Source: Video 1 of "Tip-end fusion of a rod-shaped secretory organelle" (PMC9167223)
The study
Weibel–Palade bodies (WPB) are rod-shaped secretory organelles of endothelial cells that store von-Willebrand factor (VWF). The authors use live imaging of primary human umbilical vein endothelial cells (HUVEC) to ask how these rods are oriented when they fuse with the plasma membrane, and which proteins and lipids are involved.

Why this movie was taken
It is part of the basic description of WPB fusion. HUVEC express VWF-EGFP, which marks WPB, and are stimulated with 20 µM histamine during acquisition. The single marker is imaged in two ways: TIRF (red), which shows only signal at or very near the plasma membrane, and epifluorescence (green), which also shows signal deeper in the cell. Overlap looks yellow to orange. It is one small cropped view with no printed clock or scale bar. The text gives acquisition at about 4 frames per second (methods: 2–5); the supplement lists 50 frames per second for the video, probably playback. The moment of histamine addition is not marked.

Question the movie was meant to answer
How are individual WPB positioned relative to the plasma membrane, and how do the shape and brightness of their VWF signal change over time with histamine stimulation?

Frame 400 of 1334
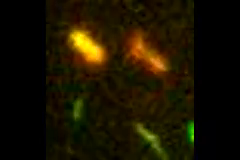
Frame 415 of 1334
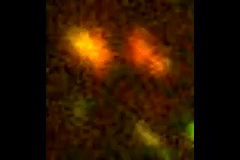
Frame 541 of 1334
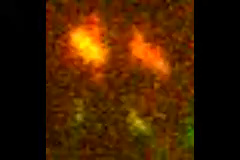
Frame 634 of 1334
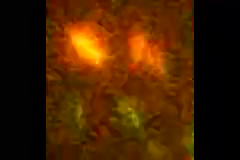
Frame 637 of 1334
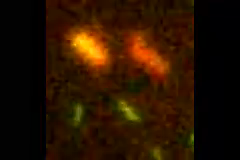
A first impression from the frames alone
Two WPB of similar starting shape unpack differently after fusion: one keeps a rod core for minutes, the other rounds up within about a second. Seen: the traveller brightens along its whole length by frame 400. It still has an elongated core in both imaging modes at frame 1333, almost four minutes later at 4 frames per second. The former partner is an equally slender rod at frame 1180, a near-round patch at 1204, and has lost its bright rear core by 1218. Both sit in the same small region of one cell, so medium and stimulus should be alike. Known: VWF tubules are stabilised by acid pH, calcium and propeptide, and normally unravel soon after the lumen neutralises. Inference: the traveller may have neutralised through a pore too narrow for full exchange of calcium or propeptide, or its tubules may be more tightly packed. The third may have opened wide. A long-lived neutral rod would be an intermediate in which dequenching and unravelling are uncoupled.

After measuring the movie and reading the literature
Side-on and end-on fusion leave different spots
In one small patch of a blood-vessel cell, two similar rod-shaped stores of a clotting protein leave different marks after fusing with the cell surface, one a lasting oblong and one a round spot, a contrast that the paper itself shows in Figure 1C and attributes, for its two classes, to side-on and end-on fusion.

Two Weibel-Palade bodies that begin as similar slender rods end differently, and that difference is real. It rests on one event of each kind. In the epifluorescence channel, which is almost unclipped, they measure 23.6 x 7.7 and 23.4 x 8.1 pixels before fusion. Afterwards the traveller keeps an aspect ratio of 2.2, while the other falls to about 1.2. The ranges do not overlap at equal delay, and the two stay apart in the same final frames. Of the three fusions in the movie, two leave oblong spots and one a round spot.

Parts of the first description need correcting. The traveller does not keep its original rod: its patch becomes about 1.6 times longer and 2.2 times wider at once, then holds. The red TIRF image is clipped and cannot show a core. The duration is probably near 138 seconds, because Figure 1C puts the two events 119 seconds apart.

The source paper already contains the observation. Figure 1C is this field, with the traveller marked as lateral fusion and the round event visible in its last panels. The text separates oblong, lateral fusions from round, tip fusions, and the supplement gives the movie the lateral label.

The cause was not seen. In favour of the authors' account, the traveller extends both ways along its axis, while the other draws toward one end. Three results weaken it. The round event's rod was visible in TIRF along its whole length, as lateral fusions should be. The upper-right rod was short, 15.6 pixels, yet left the longest oblong, 45.5 pixels, displaced from the rod. And the tilt in TIRF signal that I had counted as support appears equally in a rod that never fused, so I withdraw it. I put fusion topology at about 70% for this pair; VWF spreading outside the cell is the main rival.

The proposed narrow pore is unlikely. Reported transient or restricted-pore fusions collapse to spheres while keeping cargo, the reverse of what is needed. Nor does a bright patch lasting minutes require a special state, since VWF-EGFP disperses with a half-time near 342 seconds at 37 C.

Round collapse repeats in two of three other movies opened, one event each; an oblong spot was seen in none, though one of these could not resolve single fusions.

What remains is a timed measurement of something the figure already shows. Deciding between an open organelle and a surface patch needs external-VWF labelling over many events.

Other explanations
1. Released VWF laid along the membrane, so the oblong is an extracellular patch whose direction is set by spreading. About 15% as the main cause without lateral topology; about 50% as a companion of lateral fusion. For: instant widening, and the upper-right oblong far longer than its rod. Against: both oblongs lie near the original rod directions; untested without external antibody.
2. Narrow pore in the traveller, neutralised without calcium or propeptide exchange (first reader), about 4%. For: bright epi signal is retained (half-max integrated epi 79.6k to 55.9k). Against: immediate doubling of width; transient or restricted-pore WPB fusions in the literature collapse to spheres while retaining cargo, so a narrow pore predicts rounding. No dye, pore or propeptide readout.
3. More tightly packed tubules, about 4%. Starting sizes are nearly equal; packing is not visible.
4. Tethering or cytoskeleton prevents collapse, about 4%. No marker; not excluded.
5. Clipping, focus or display artefact, <3% for the contrast: little epi clipping, same-frame comparison.
6. Second unfused WPB over the patch, about 2%: one-step appearance, wider than any unfused rod, no arrival in kept frames.

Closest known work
NEAREST: PMC9167223 (source; opened, opening section and targeted passages). Same events, same oblong/round contrast, explained by fusion topology. Left as new: only the timed shape measurement (oblong for about 2 min in 2 of 2 oblong events), already visible in Fig. 1C.
PMC4169479 (opened, passages): transient WPB fusion keeps a rod 30-200 ms, then collapses to a swollen spheroid with immobile VWF-EGFP. Same: VWF retained. Differs: round.
PMC3843139 (opened, passages): rare stand-alone foot signals with collapse to a sphere and propeptide retained; argues against the narrow-pore reading.
PMC3214045 (opened, passages): slow VWF-EGFP dispersal, half-time 342 s at 37 C; accounts for persistence of signal, not for its shape.
PMC10003102 (opened, passages): tubule order gives rod shape; background only.
PMC5558267, PMC8794916, PMC6166140: search summaries only, not opened.

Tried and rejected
Withdrawn: TIRF/epi tilt before fusion as evidence for the docked end; an unfused control rod gives tilts of similar size. TIRF shape as evidence of a core: clipped. Thresholds 30/50/70% tested. Same-frame comparison removes focus, bleaching and gain changes; frame 844 is the one failure. No identical neighbours among kept frames of the main movie, but each source frame is repeated in Video 2, so file frames are not a clock. Video 3 by eye gave no usable single-event shapes. Seven literature searches found no other paper whose listed summary reports persistent oblong spots; open titles and abstracts only. Cannot be run: dye entry, propeptide loss, external VWF antibody, CLEM, shape statistics over many fusions.

